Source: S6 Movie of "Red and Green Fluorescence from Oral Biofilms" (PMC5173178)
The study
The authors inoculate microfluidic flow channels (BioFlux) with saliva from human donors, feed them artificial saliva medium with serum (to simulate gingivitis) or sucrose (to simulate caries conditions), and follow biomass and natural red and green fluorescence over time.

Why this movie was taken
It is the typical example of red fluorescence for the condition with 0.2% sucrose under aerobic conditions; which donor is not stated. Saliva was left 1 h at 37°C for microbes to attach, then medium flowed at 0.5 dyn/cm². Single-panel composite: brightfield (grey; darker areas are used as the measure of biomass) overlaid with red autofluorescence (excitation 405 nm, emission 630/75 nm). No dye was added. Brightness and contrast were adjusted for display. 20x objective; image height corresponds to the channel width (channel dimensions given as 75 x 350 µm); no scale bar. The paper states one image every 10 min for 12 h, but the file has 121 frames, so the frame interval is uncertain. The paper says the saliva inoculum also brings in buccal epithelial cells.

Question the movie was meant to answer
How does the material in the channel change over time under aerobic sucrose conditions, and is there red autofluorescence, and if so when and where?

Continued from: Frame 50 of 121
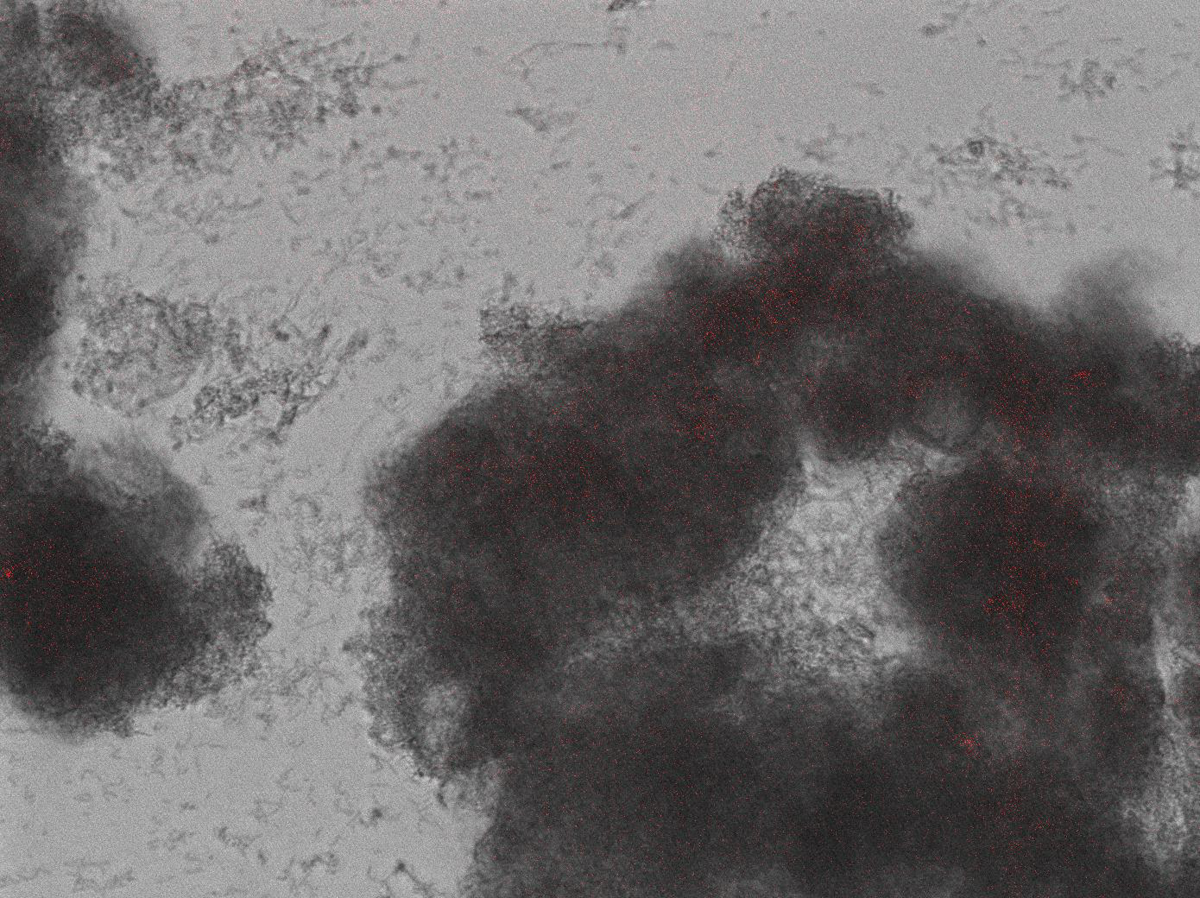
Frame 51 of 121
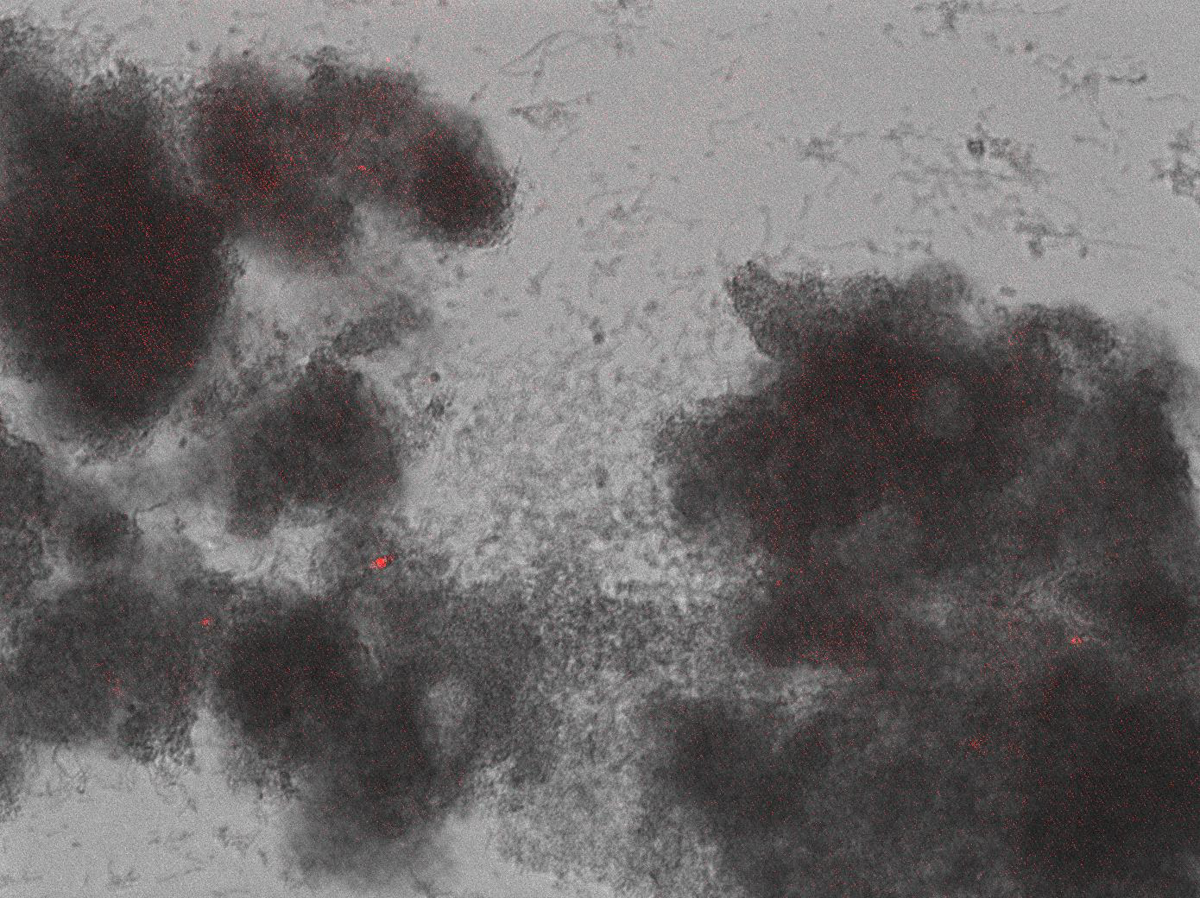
The biofilm is still turning over mechanically: drag has broken up the large mass, carrying off or shifting its upstream half, while new aggregates lodge upstream, mostly along the upper side. These were probably shed farther upstream or rolled in from the channel's edge, since division could not build them in one frame. Where the mass tore away, a thin granular layer bridges the gap, probably a remnant that grips the wall better than the material above it did. Both pale rounded landmarks keep their places, so patchy anchorage persists, but clusters on the open upper wall have thinned or lost cells.

Faint red grain appears in the newly arrived upper aggregates and downstream mass, but is weaker in parts of the lower biomass. A much brighter, compact red body has appeared at the margin of the lower upstream biomass, probably delivered with the fragments. A faint spot in the lower downstream mass barely moves, suggesting that the biomass around it is held.

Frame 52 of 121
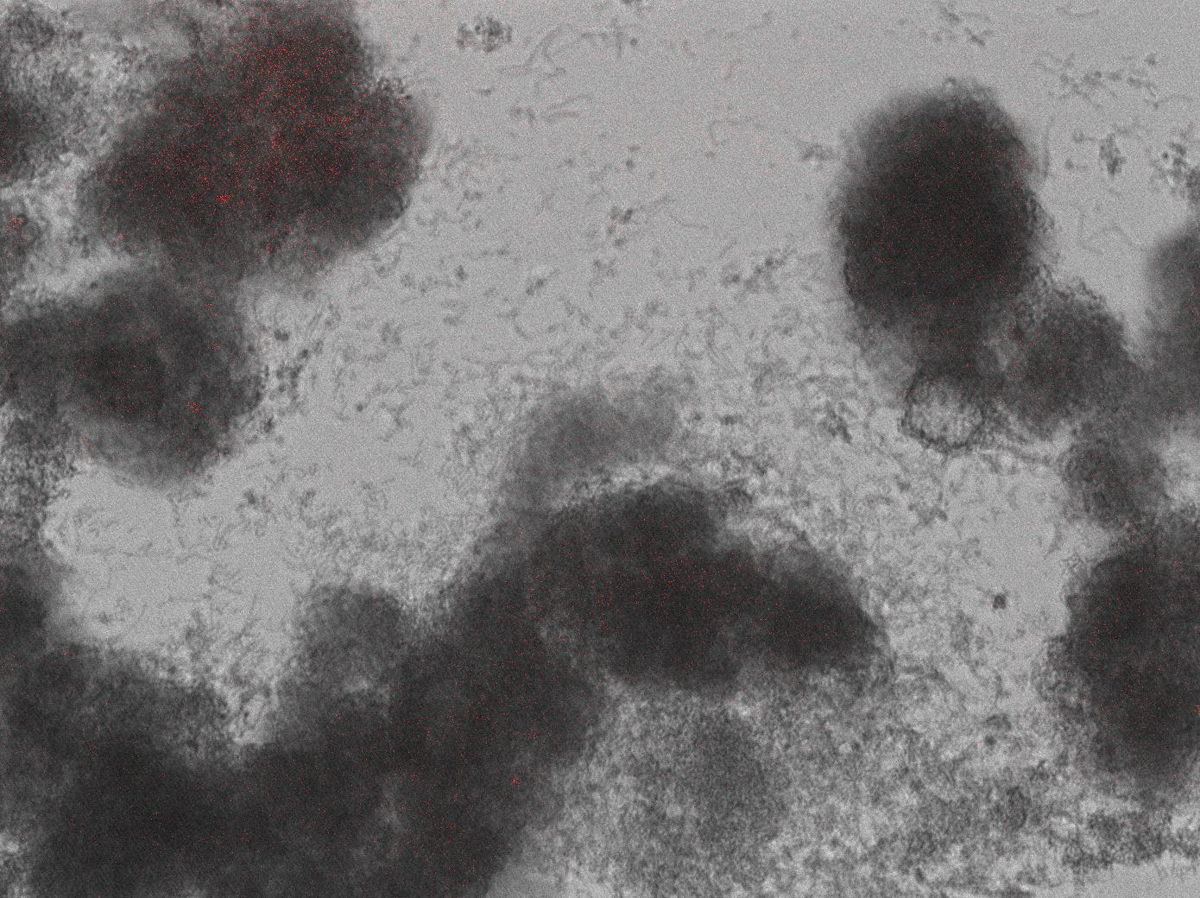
Drag has torn the biofilm apart again, and the large downstream mass did not hold. Most of it has left or been rearranged within one frame, while a dense oval aggregate has lodged above its old site and a thick band now crosses the lower side. These are probably cohesive pieces shed upstream or rolled from local biomass, since division cannot build them this fast.

The ring-outlined body is uncovered exactly where it showed as a pale patch inside the former mass, so it stays anchored while the biomass over it comes and goes. Short cells and threads remain on the exposed wall around it, and a granular layer lies where the lower downstream mass was, leaving possible seeds for regrowth.

Red grain is clearest in the upper upstream aggregate and much weaker in the equally dark oval one. That favours pieces differing in fluorophore content, perhaps porphyrin, over darkness alone. The bright compact red body is no longer visible, either carried off or buried.

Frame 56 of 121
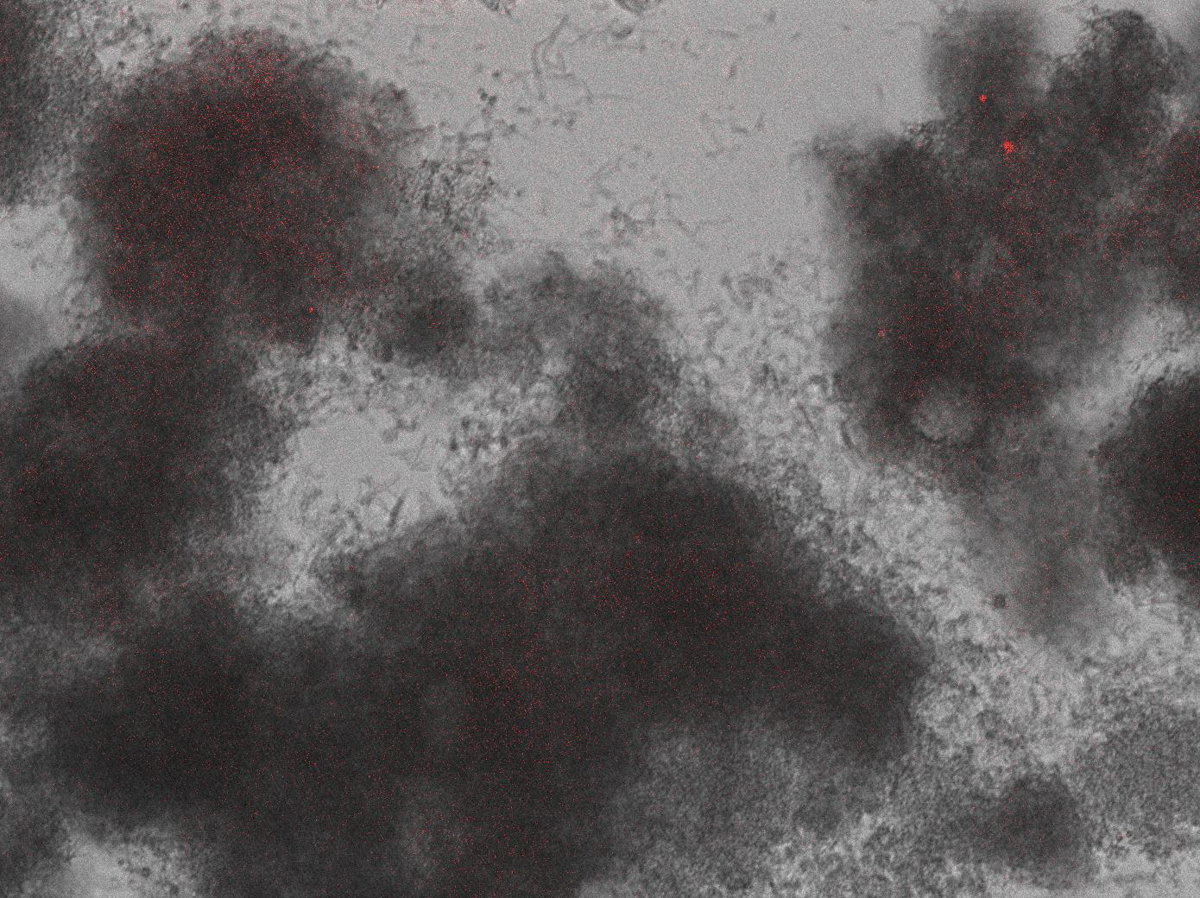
The biofilm is alternating between holding and sloughing. To frame 54 the aggregates mostly keep their places, with the upstream pieces reshaping and creeping. By frame 55 drag has removed or broken up the oval aggregate, and a larger, lobed mass has lodged over the ring-outlined microcolony, again too quickly for division alone. This arrangement largely persists to frame 56, although a dense lower downstream piece mostly leaves.

The large lower mass survives throughout and broadens, so it probably grips better, gaining material by growth and capture. Beside it the granular carpet becomes denser on previously open wall, consistent with residual cells regrowing, though shed cells may also settle there.

Red grain strengthens across several masses by frame 53, including the oval aggregate, and even slightly over bare wall. That abrupt, shared rise is probably partly imaging, but the ranking survives it: the upper upstream biomass stays redder than the oval one. The study's companion movie of the same field shows these two pieces no brighter in green in the redder one, which supports a real difference in fluorophore make-up rather than thickness alone. Two compact red bodies arrive with the lobed downstream mass and stay put, so they are probably embedded cells or particles.

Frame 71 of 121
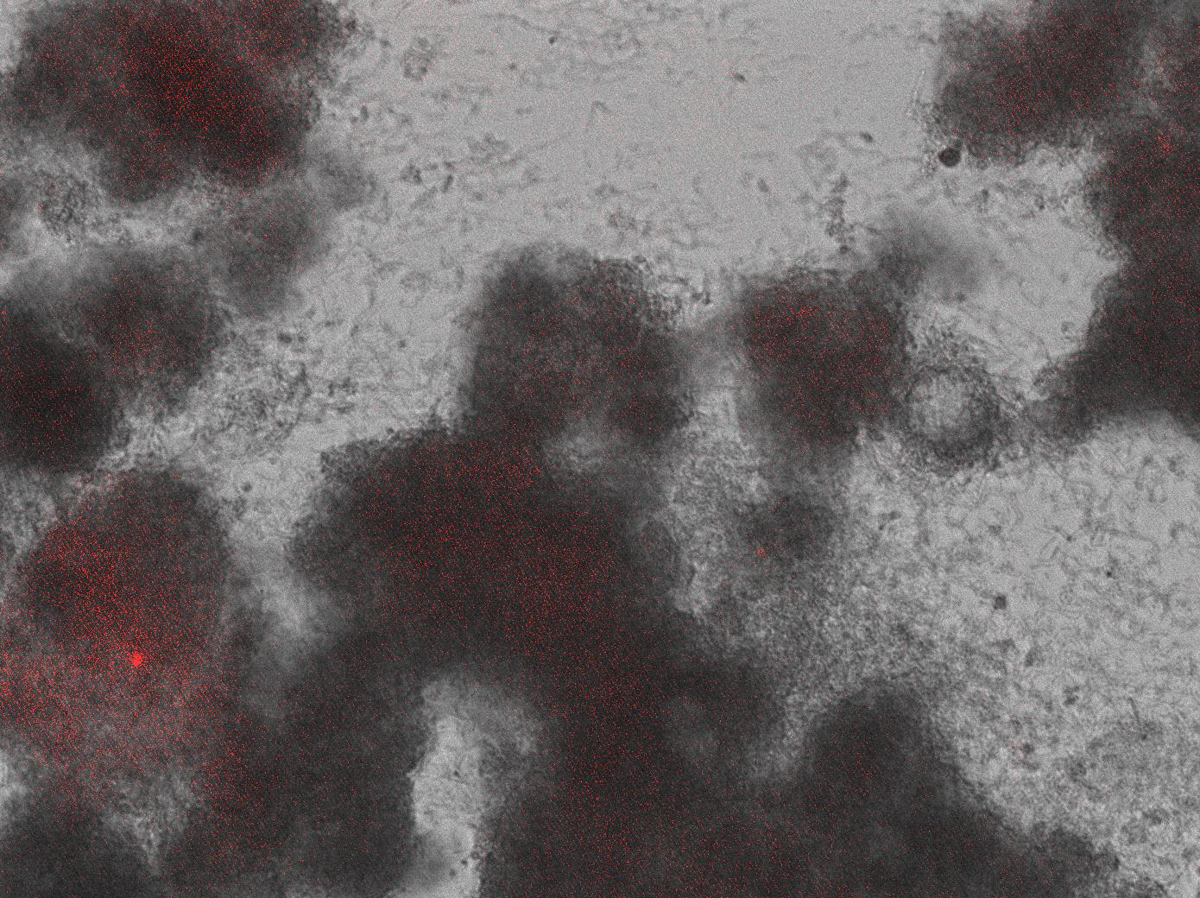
The biofilm nearly fills the channel, sloughs again, then comes almost to rest. Aggregates cover almost 90% of the view at frames 59 to 62, arriving too fast for division alone, so captured pieces probably dominate. By frame 63 drag has reopened the upper side, and after a last rearrangement at frames 64 to 65 the masses hardly move through frame 71. The ring-outlined microcolony still keeps its place, whereas the lower mass, which had held through earlier sloughing, was torn open and reshaped.

The residual cells on open wall show no clear growth from frame 66, unlike the early chains. Sucrose-derived acid, nutrient depletion or slowed flow could explain this pause; the movie cannot separate them.

Red fluorescence peaks in the crowded biomass at frame 61. Later it is strongest in a lower upstream aggregate that arrived at frame 64, including a fairly translucent part, while darker neighbours are dimmer. That supports a real, unevenly distributed fluorophore, possibly porphyrin. Its signal falls by roughly a quarter between frames 66 and 71, perhaps from photobleaching, which is known for porphyrin (PMC4956196).

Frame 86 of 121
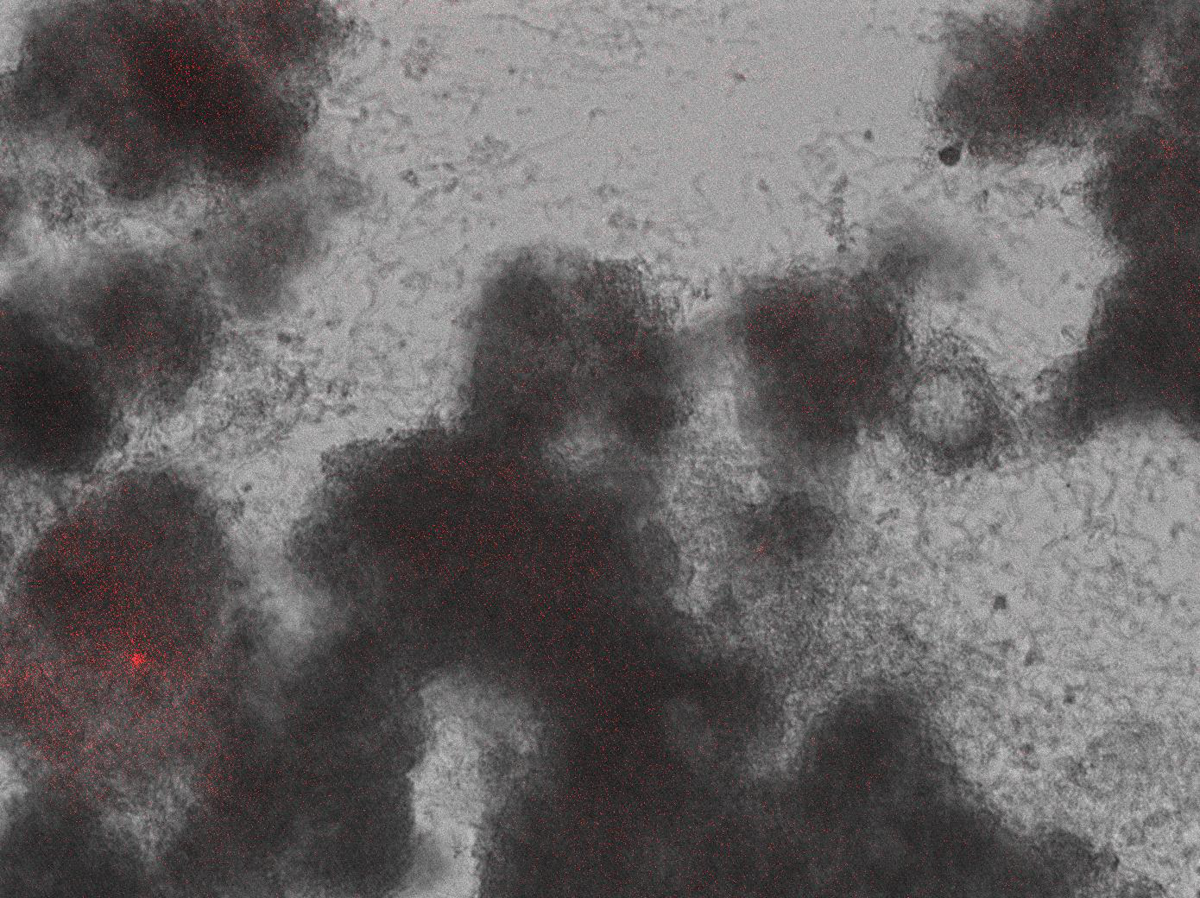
The biofilm has stayed at rest, with neither growth nor sloughing evident. Every large mass keeps its place through frame 86, and so does the ring-outlined microcolony. The only slow trend is loss: thin margins pale, most clearly a translucent flap on the upper upstream aggregate, so a few cells may be leaving or dissolving there. The residual cells on open wall show no clear increase, although early chains doubled in about three frames, a pace that would give roughly five doublings over this interval. Division has therefore probably slowed sharply or stopped at the exposed wall, though thick masses could hide some turnover.

No large pieces drift through or lodge, which fits reduced flow. But small specks still appear for single frames on open wall, so loose cells remain and some liquid movement is possible. Nutrient loss or acid could act with or without a blockage; neither is measured here.

Red fluorescence remains strongest in the lower upstream aggregate, around the same embedded bright body. Several masses flicker together from frame to frame, probably an imaging effect, but beneath this the signal falls by about a third from its level at frames 65 to 70, while the bare wall does not dim. Photobleaching or loss of fluorophore is likely; nothing suggests new accumulation.

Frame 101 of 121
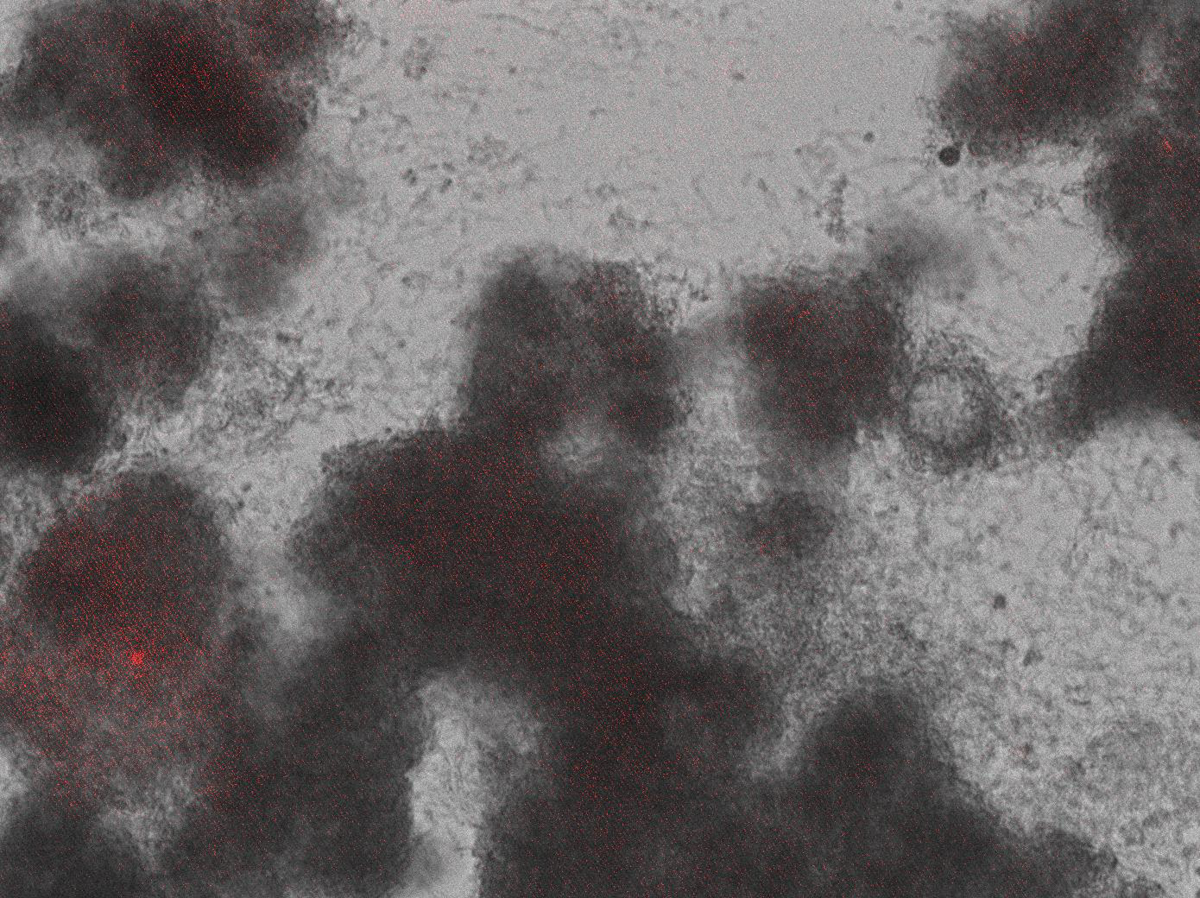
The biofilm remains at rest, without growth, large-scale shedding or capture. Every mass keeps its place, the ring-outlined microcolony and the small dark body at the edge of an upper aggregate stay put, and residual cells on open wall do not multiply; their slight softening is probably focus drift. Thin margins go on paling slowly, so the masses are if anything losing material at their edges. The standstill since frame 66 now spans about 11 doublings at the early chains' pace, so division at the exposed wall has probably almost stopped. Weak flow would explain why no large pieces arrive or leave, though occasional single-frame specks show that some loose cells or particles remain, and a firmer matrix could also hold the masses. The cells may be starved or acid-inhibited rather than dead; the movie cannot tell.

Red fluorescence brightens in several masses together around frame 93 and falls by frame 97, too synchronously for local synthesis, so this is probably imaging flicker. Averaged over it, the signal has levelled off at about 60% of its level when the masses came to rest. Its pattern is stable, strongest in the lower upstream aggregate around the embedded bright body, which fits fluorophore retained in that piece without clear new accumulation.

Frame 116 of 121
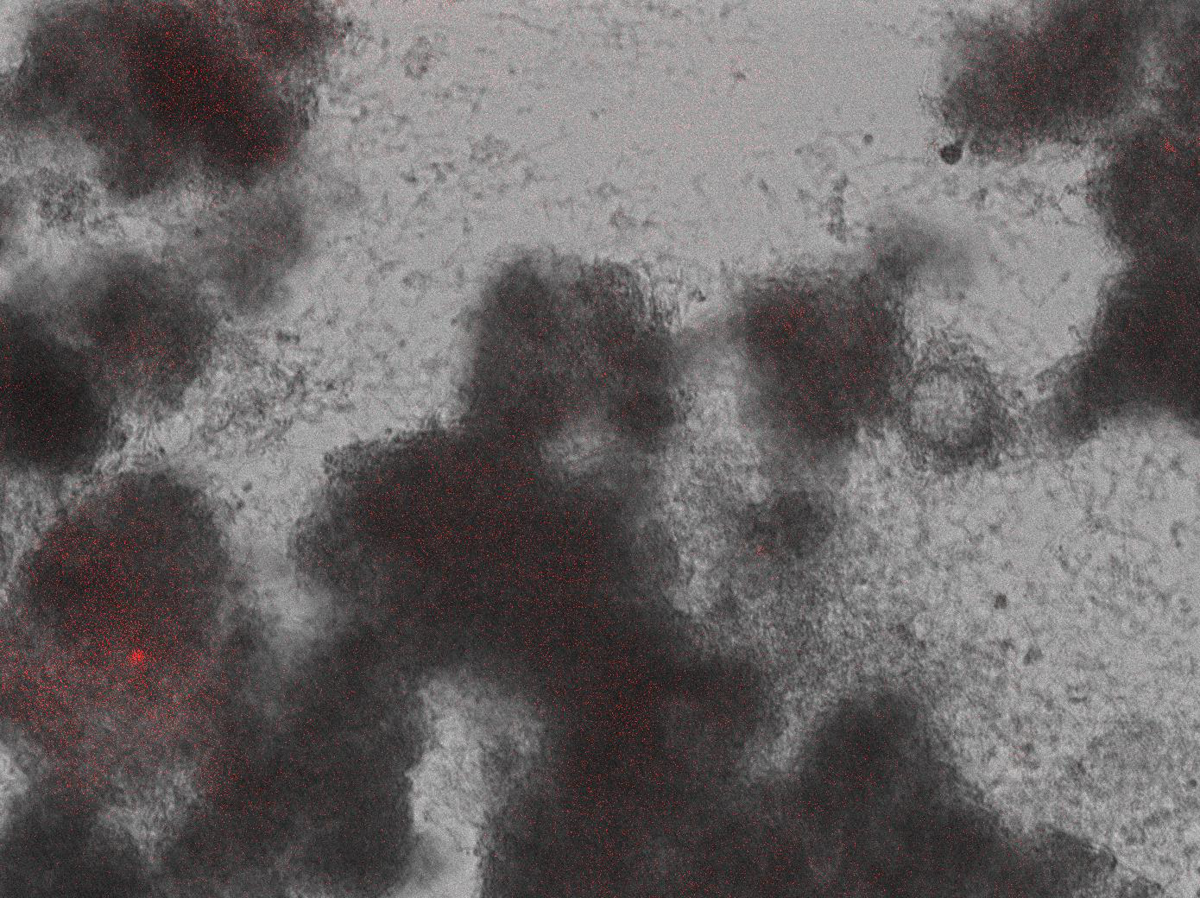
The biofilm stays at rest: residual cells on open wall still show no clear division, and the large masses neither grow, shed large pieces nor capture any through frame 116. The ring-outlined microcolony and the small dark body at the edge of an upper aggregate also keep their places. The standstill now spans about 17 doublings at the early chains' pace, so the arrest is sustained, at least at the exposed wall. Weak flow with starvation or acid remains a likely cause. The translucent flap on the upper upstream aggregate keeps paling without a break, now passing about 90% as much light as open wall against 84% at frame 101, and other thin margins do likewise. Slow loss or dispersal of cells at the edges would fit, as would gradual settling.

Red fluorescence flickers without a lasting rise, and on average stays a little over half its level when the masses came to rest. It remains strongest in the lower upstream aggregate around its bright body, and a smaller red spot in the downstream mass also stays put. Such persistence without growth suggests fluorophore retained in particular pieces, possibly porphyrin, though slow synthesis balanced by bleaching cannot be excluded.

